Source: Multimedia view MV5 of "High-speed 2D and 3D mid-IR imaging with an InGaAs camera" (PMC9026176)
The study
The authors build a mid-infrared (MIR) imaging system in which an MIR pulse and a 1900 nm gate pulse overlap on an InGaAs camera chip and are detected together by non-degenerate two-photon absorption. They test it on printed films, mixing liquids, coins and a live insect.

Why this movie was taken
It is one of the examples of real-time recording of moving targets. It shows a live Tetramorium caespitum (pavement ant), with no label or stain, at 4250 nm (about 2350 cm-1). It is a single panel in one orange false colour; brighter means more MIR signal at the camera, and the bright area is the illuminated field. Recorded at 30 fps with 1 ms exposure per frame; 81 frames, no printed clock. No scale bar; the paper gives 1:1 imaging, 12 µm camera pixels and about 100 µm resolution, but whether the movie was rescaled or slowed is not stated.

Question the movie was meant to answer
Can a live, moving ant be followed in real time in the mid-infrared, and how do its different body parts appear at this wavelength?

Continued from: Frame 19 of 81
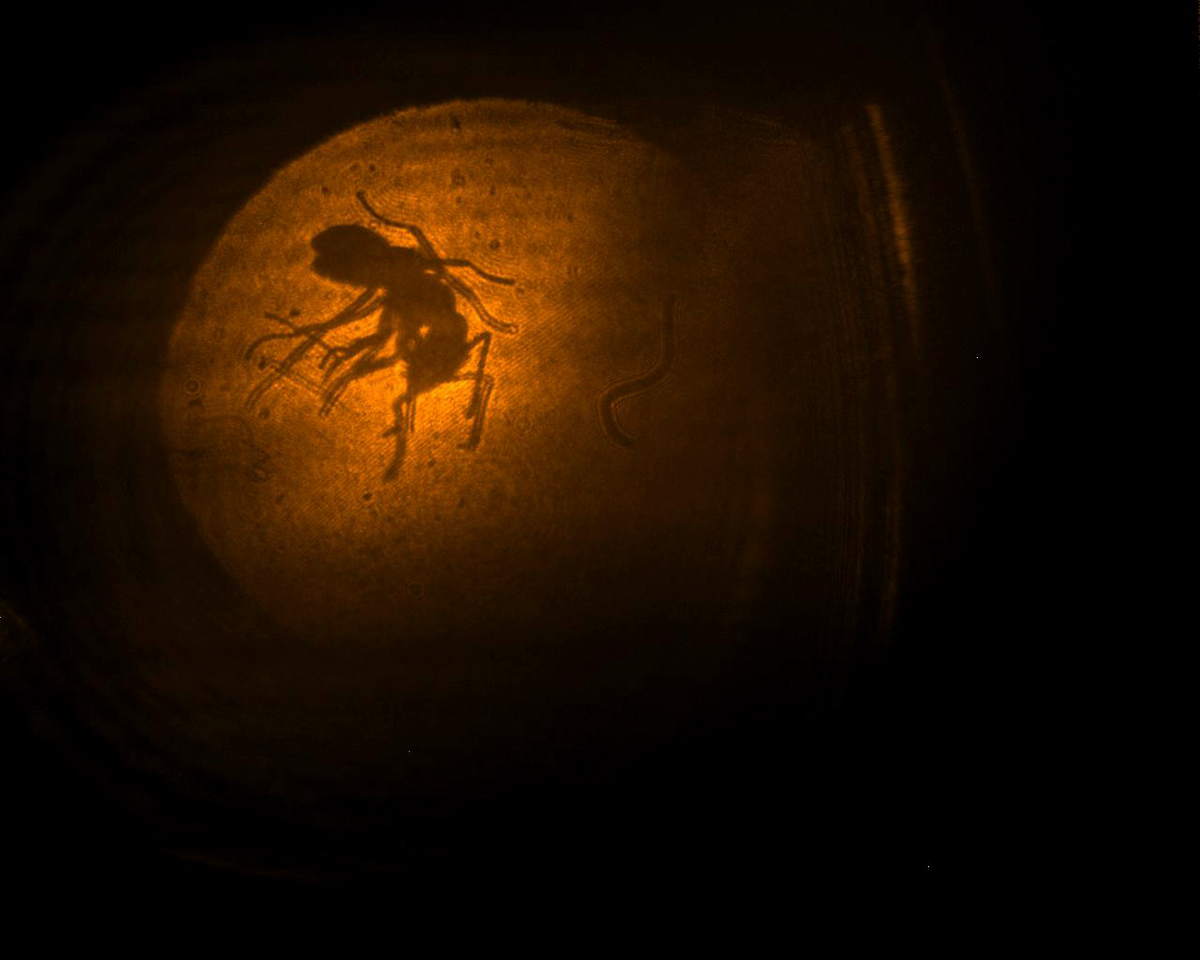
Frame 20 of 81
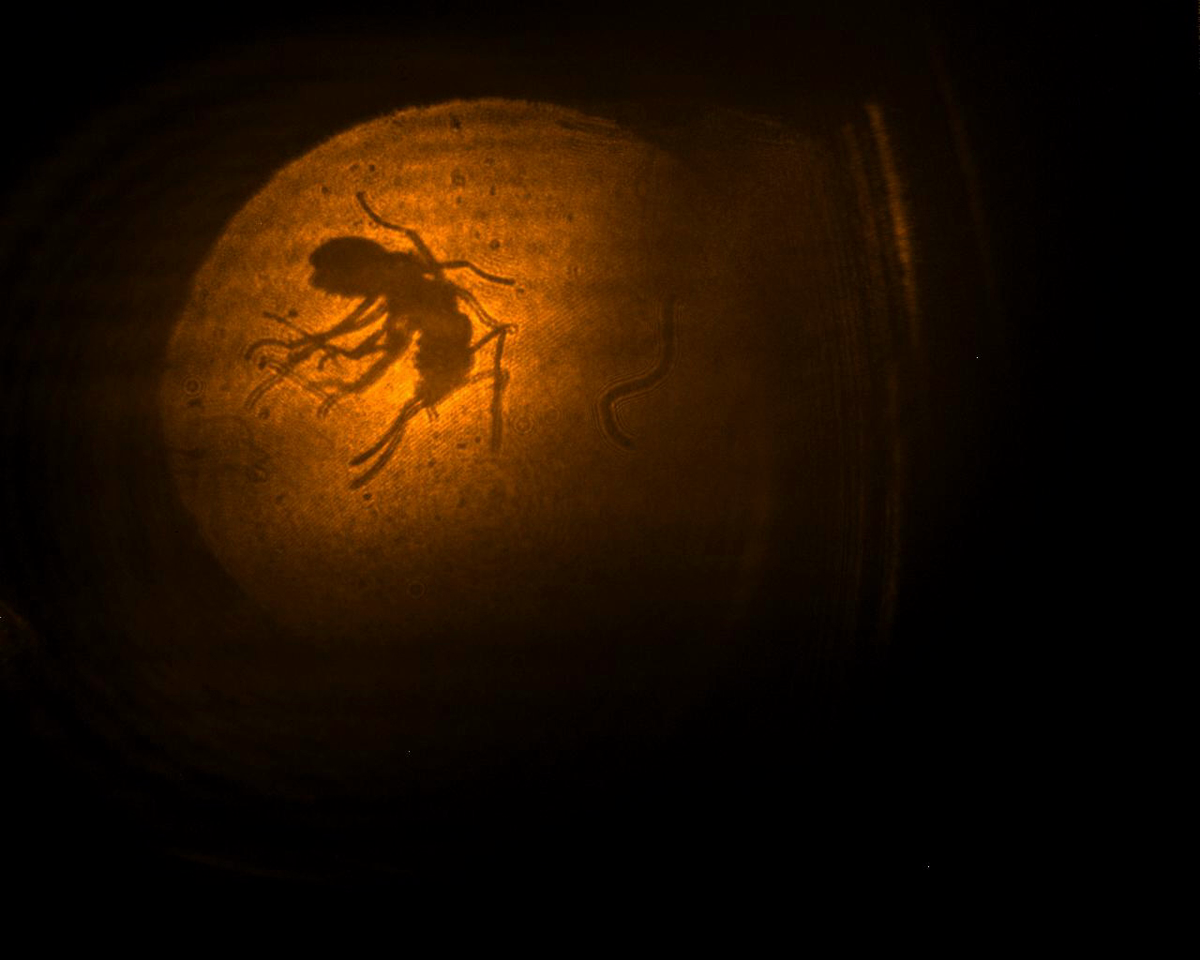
The ant keeps its body folded and sweeps one antenna back toward its legs. In one frame interval (about 0.03 s if real time), two long processes come to lie straight and nearly side by side from the head toward the leg-crowded flank. They have the same shape and are displaced like other doubled parts, so they are most likely one antenna and its second image. Scape muscles have probably thrown it into the position from which an antenna can be laid across a foreleg, but no foreleg meets it here, so probing is equally possible. The other antenna stays bent on the far side of the head.

The head separates from the limb bases beneath it and shows a longer, bristly profile, so it has probably turned or rolled at the neck. The gaster moves only slightly toward the crowded flank and its two images stay equally close.

The hind and middle feet on the opposite flank and several on the crowded flank stay put. The grips therefore still anchor the body, while most of the rapid movement is in the head and its antenna.

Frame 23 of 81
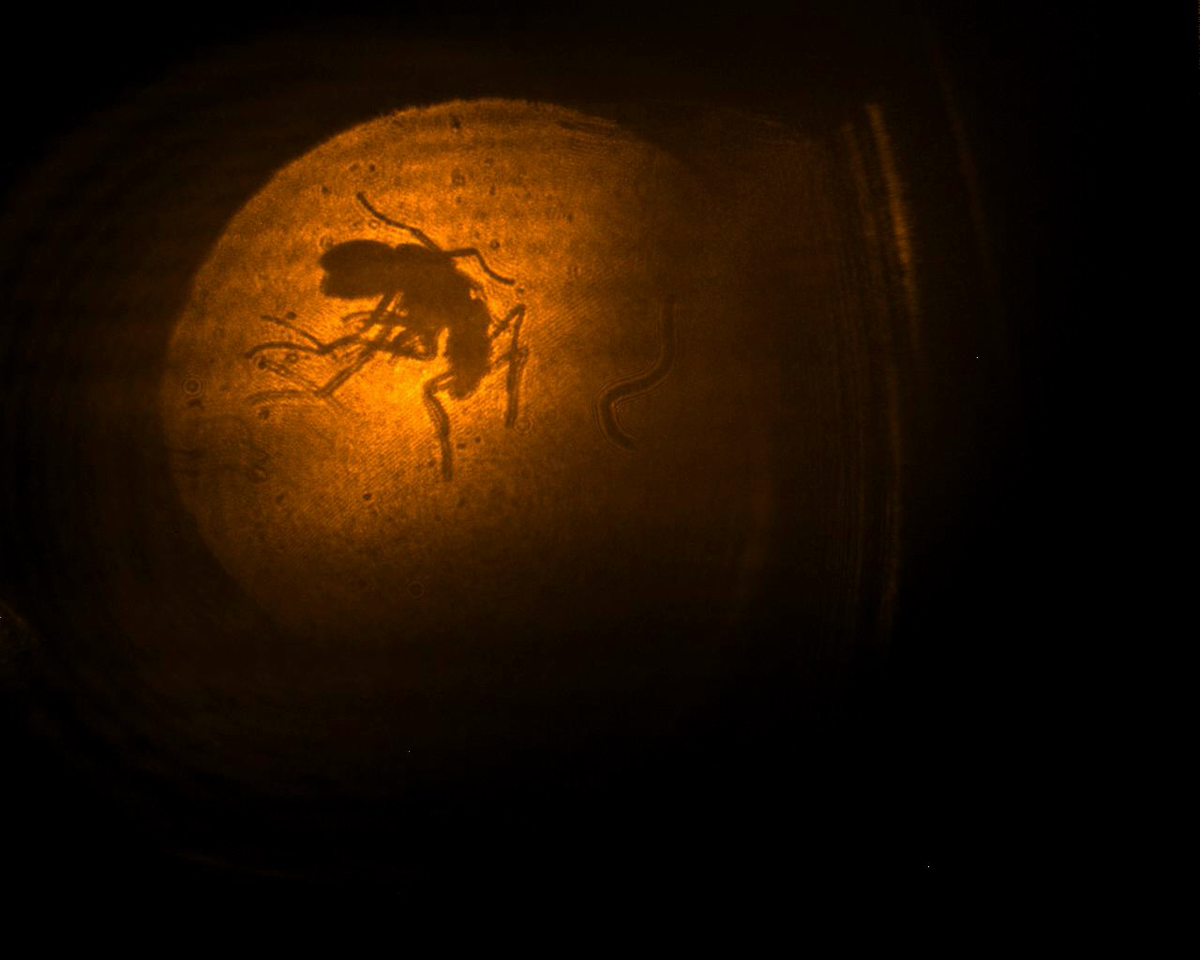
The ant flicks its antenna forward again and works the legs beneath its folded body. The antenna leaves its backward reach without having met a foreleg. Within one frame interval only a stub and a faint fan-shaped streak remain, because it moves too fast for the exposure, and then it hangs sharply elbowed ahead of the head and stays there with its two images overlapping. Scape muscles probably drive this. The head loses its broad, bristly profile and looks narrower, consistent with rolling at the neck.

On the opposite flank the hind and middle feet stay fixed. The elbowed appendage nearest the head is the other antenna; it shifts outward, then back, as its two images part.

On the crowded flank the middle foot, fixed until now, leaves its place. Several limb segments blur beneath the mesosoma and one ends sharply folded, while outer feet hold. The middle leg and a foreleg are probably being rubbed together or drawn past the head, as in grooming, although a search for holds would look similar. The head and finally the gaster shift slightly toward the opposite flank. The gaster's two images keep their spacing, so its posture is maintained.

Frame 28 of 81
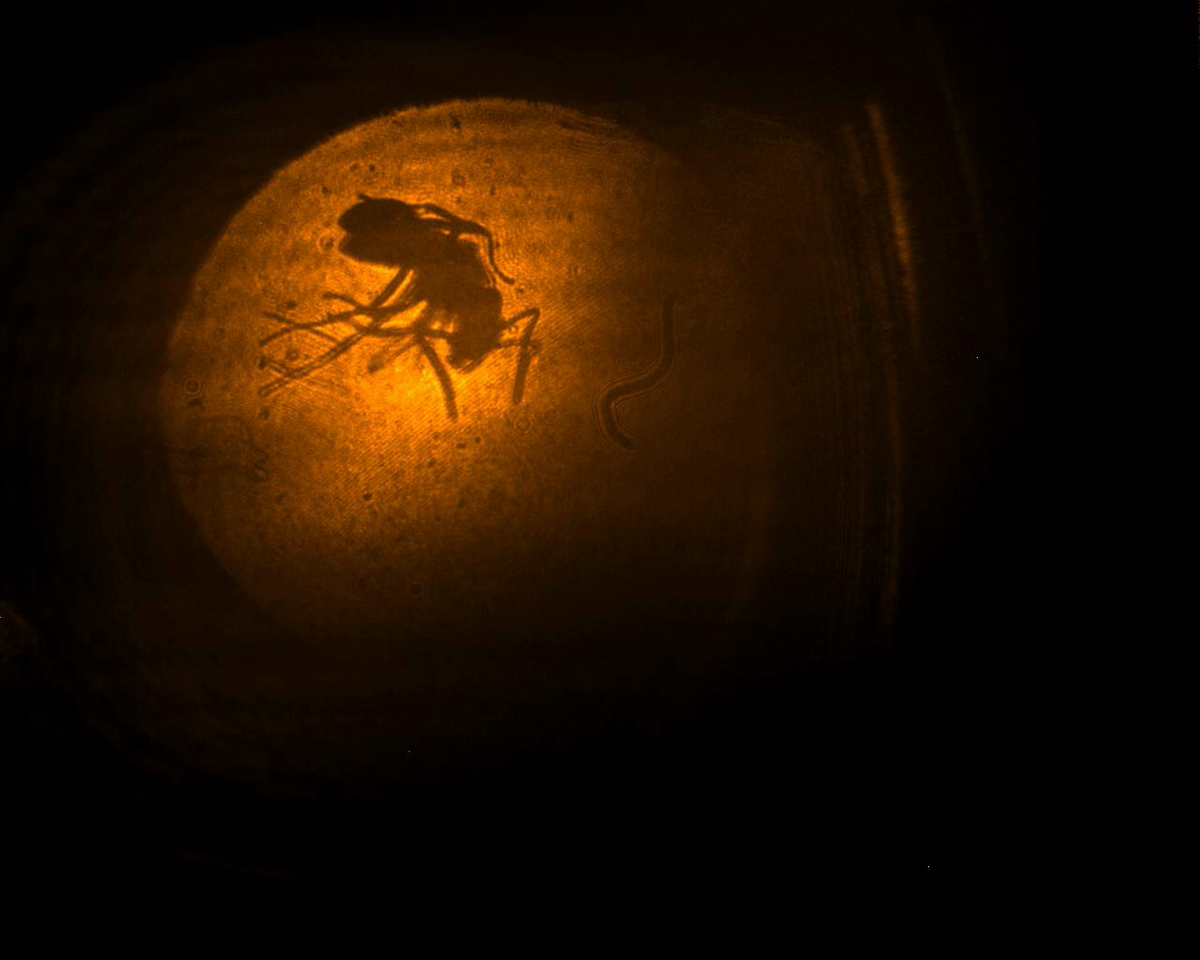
The ant breaks its holding pattern with a sudden sideways lunge. For four frame intervals the trunk barely moves while limbs beneath the mesosoma keep blurring, perhaps still rubbing against one another. In the fifth (about 0.03 s if real time), the whole body jumps toward the opposite flank by most of a gaster width. The hind foot beside the gaster and the middle foot near the waist stay put, so the trunk moves over them and their legs fold close to the body. The legs on the crowded flank look straighter and some of their tips shift inward. Probably they push while the gripping legs pull, since both would add force in this direction.

Before the lunge, a folded limb beneath the mesosoma swings toward the gaster and then out of its crowded position, perhaps to get purchase.

The elbowed antenna near the head bends up under the face, then appears straight, and its base is hidden where it passes the limb bases. It could be confused with a foreleg here. The gaster's two images keep nearly the same spacing and direction through the approach to the lunge, so its notch does not report a curl.

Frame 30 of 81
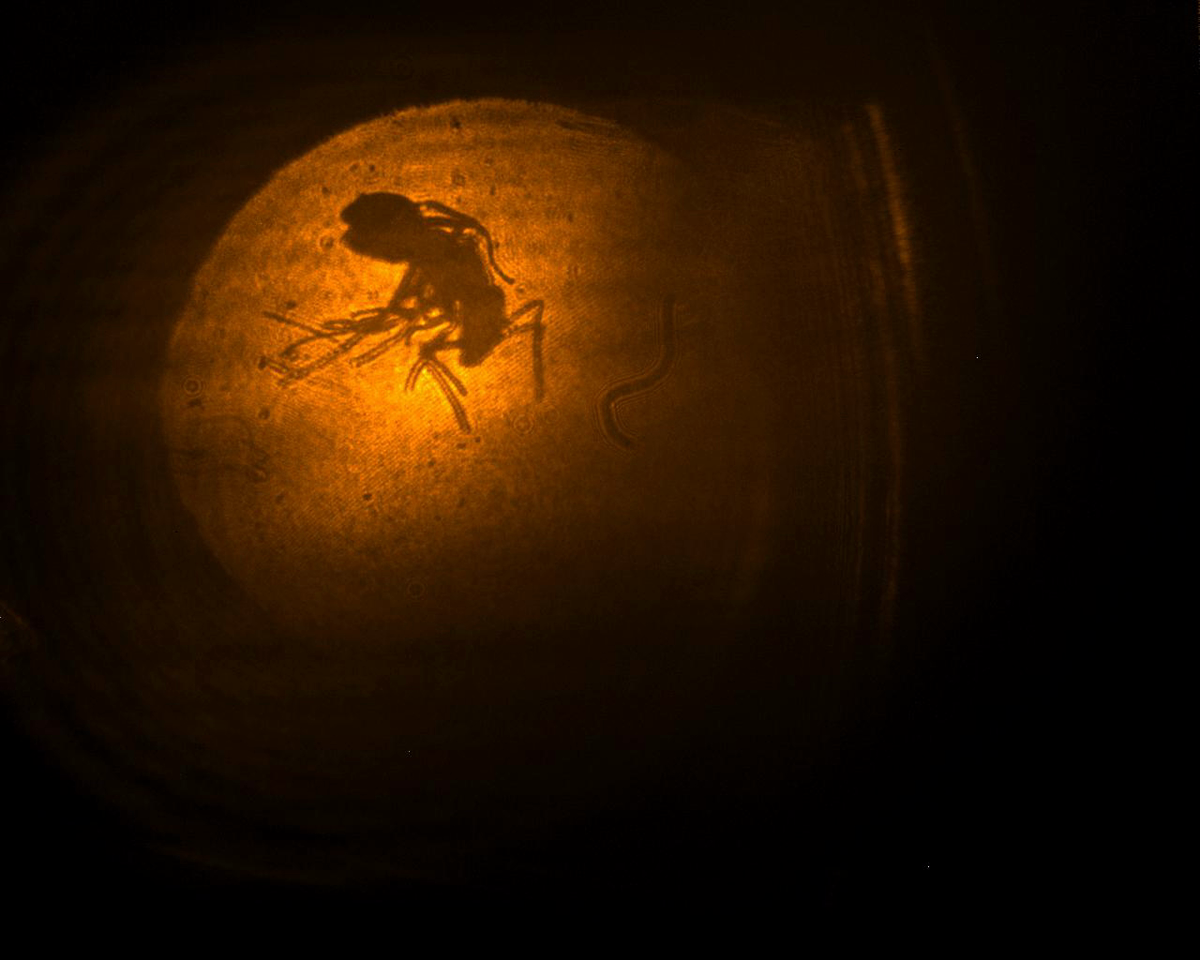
The ant has stopped its lunge and holds its trunk nearly still while it rearranges limbs around the remaining footholds. Over two frame intervals (about 0.07 s if real time), the head shifts only slightly. The middle foot near the waist on the opposite flank and at least one outer foot on the crowded flank stay put, so the new posture is probably braced by these grips. Beneath the mesosoma, a blurred stub becomes a long limb within one interval, while a neighbouring arched leg lowers, probably searching for purchase or still working against its neighbours.

The elbowed appendage on the far side of the head is the second antenna rather than a leg. It swings outward in both intervals while its two images draw together at the tip, as expected if scape muscles lift it away from the surface.

The antenna on the crowded side now shows its elbow and its connection to the head. Its outer part appears as two nearly parallel branches, which are probably the antenna and its second image; a third, shorter branch may be the end of a foreleg. The gaster keeps its notch.

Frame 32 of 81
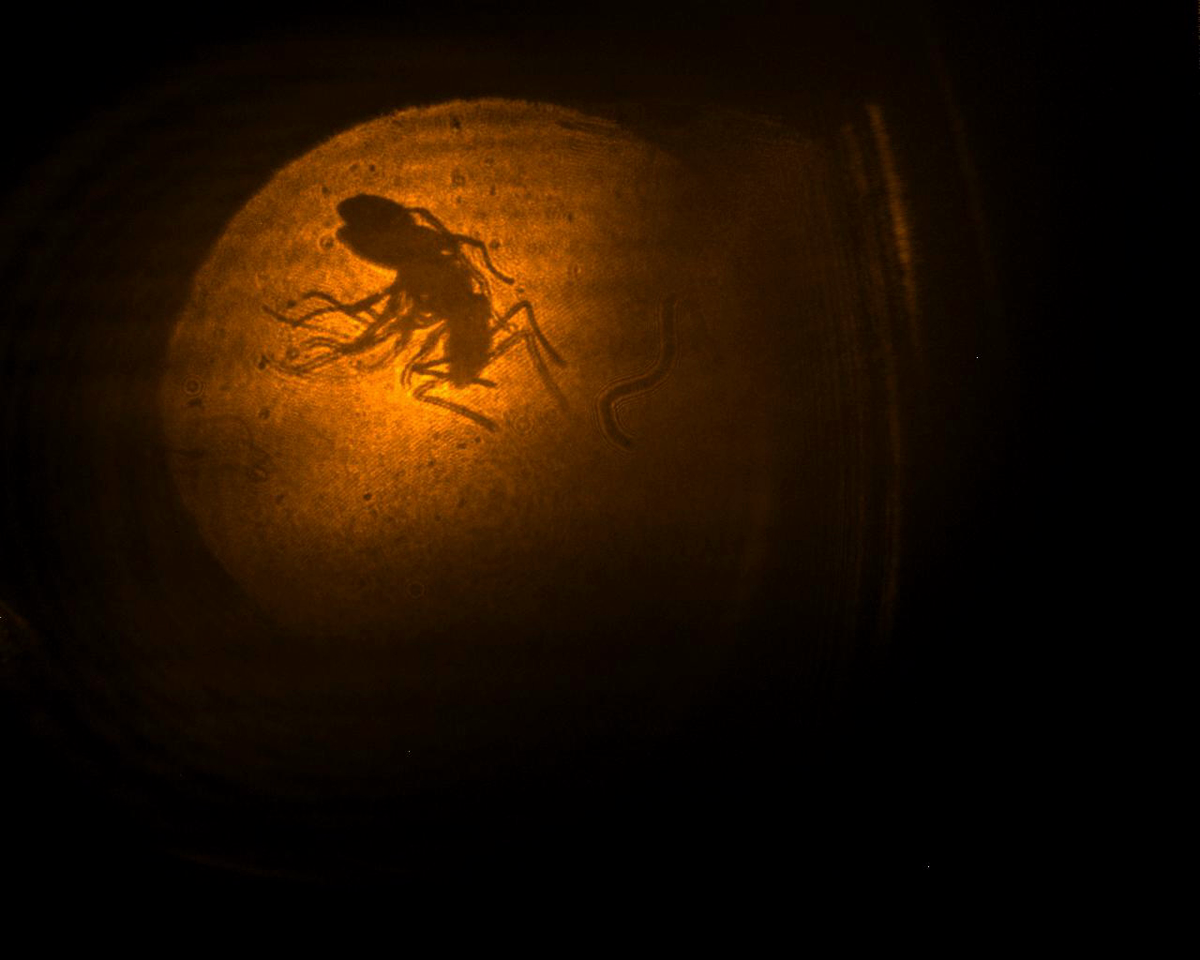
The ant moves both antennae while its planted feet hold the trunk nearly in place. Over two frame intervals (about 0.07 s if real time), the antenna on the crowded side swings by roughly 35° toward the opposite flank and ends up crossing the tip of the head. Its two near-parallel branches keep their shape and spacing, as one antenna and its second image would. On the far side of the head, the other antenna reaches outward and its two images part, so it has probably dipped toward the surface. Scape muscles probably drive both movements, perhaps to touch and smell the newly faced side.

The head end extends a little further from the gaster and looks narrower, consistent with slight unbending or rolling at the neck. The foot near the waist stays fixed while its leg becomes more bent, so it still anchors the body.

On the crowded flank, a limb blurs and then appears sharply arched while outer feet hold, probably another attempt to regrip or a rub of one leg against another. The gaster's two images keep their spacing.

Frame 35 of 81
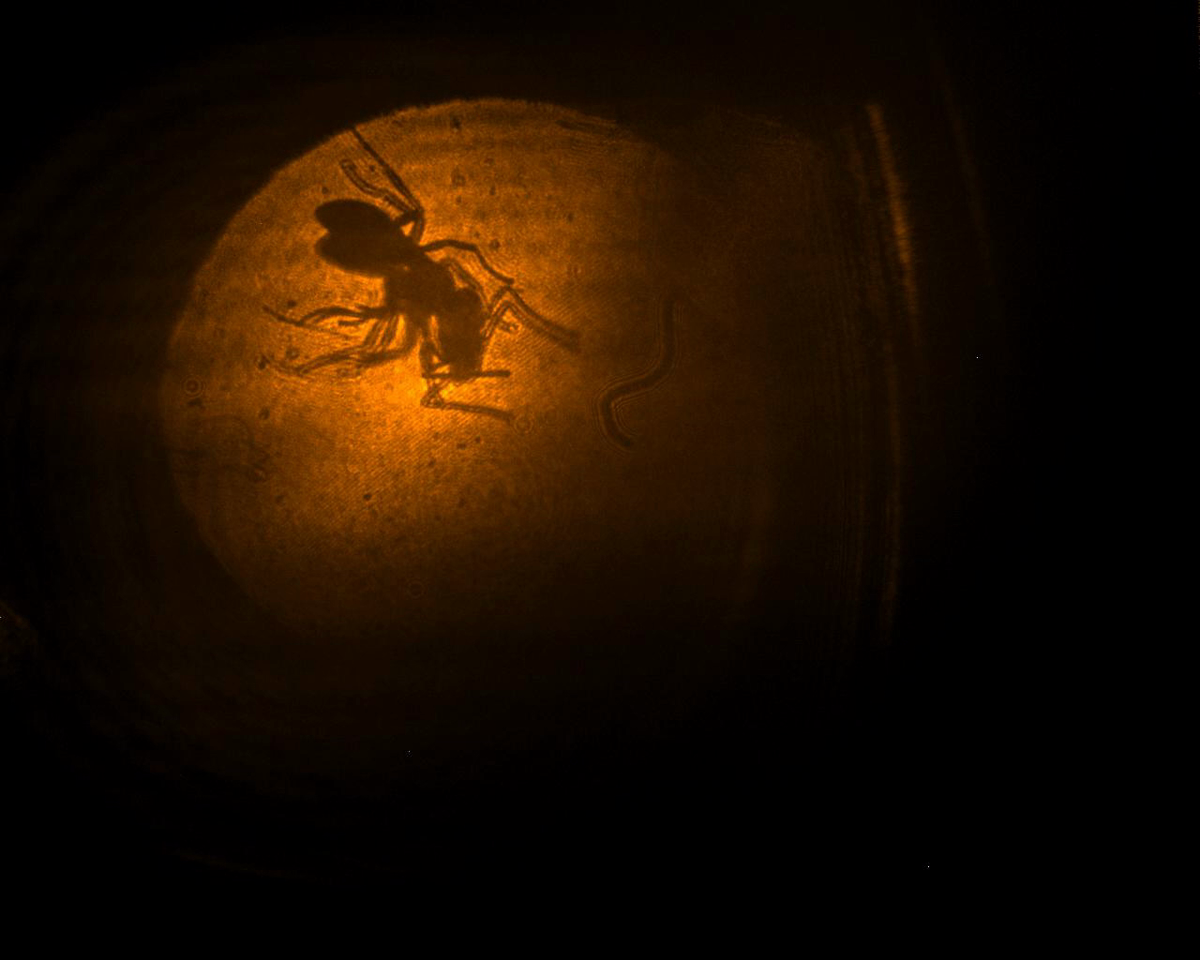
The ant throws a hind leg backward past its gaster to a new hold. A thin tip first emerges beside the gaster at the place that foot held before the lunge, so it had probably stayed planted while the gaster covered it. One frame interval later (about 0.03 s if real time), the leg extends straight beyond the gaster from a knee near the waist, with a paler second image beside it, and then holds. Femoral and tibial muscles probably drive this fast step. The gaster shifts away from the extended leg while the head stays nearly in place, and the middle foot near the waist still anchors.

The limbs beneath the mesosoma clear away as that leg appears, then return in the last interval, when the antenna on the crowded side also swings slightly toward the opposite flank. The two images of the other antenna draw together, so it has probably been lifted.

Limbs form similar pairs with the same displacement, and far more processes are visible than six legs and two antennae. Direct and second images therefore have to be counted together. The two gaster lobes follow the same rule and move further apart, which suggests that the gaster is lowered toward the surface.

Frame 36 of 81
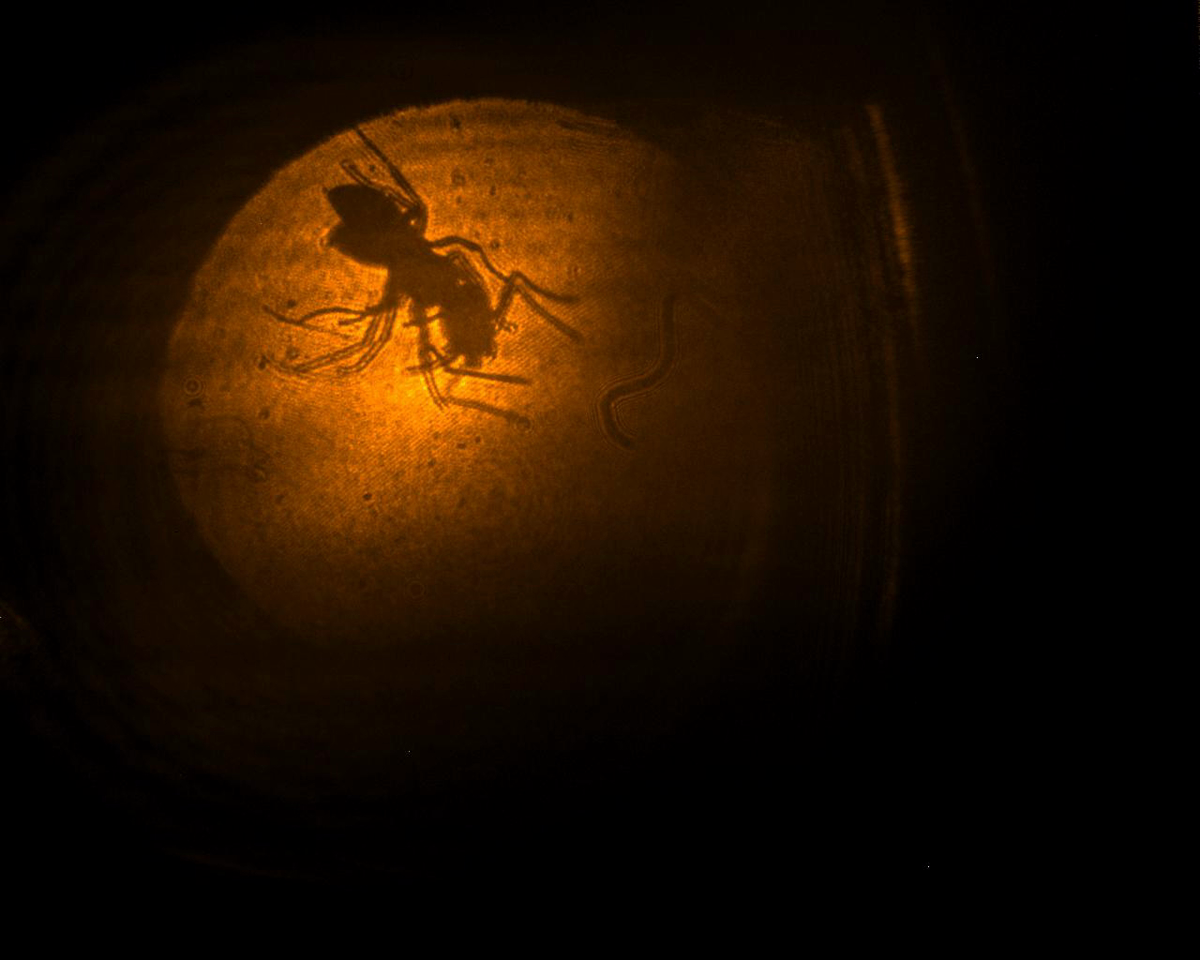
The ant turns its head end while its feet hold, and probably rolls or pitches its trunk as well. In one frame interval (about 0.03 s if real time) the head shifts toward the opposite flank and changes from a narrow to a broad, bristly profile, while the gaster looks shorter. The backward-thrown hind leg and the outer feet on the crowded flank keep their tips in place. A limb on that flank becomes sharply kneed beside the head, probably a foreleg being drawn up or set down.

Both gaster lobes change from rounded to pointed together and the notch widens, as expected for one gaster seen twice. Their wider parting suggests that the gaster is still being lowered toward the surface. The near-parallel processes ahead of the head also shift together, consistent with one antenna doubled.

On the far side of the head, the other antenna's two images, which had met, now separate, so the ant has probably lowered that antenna again.

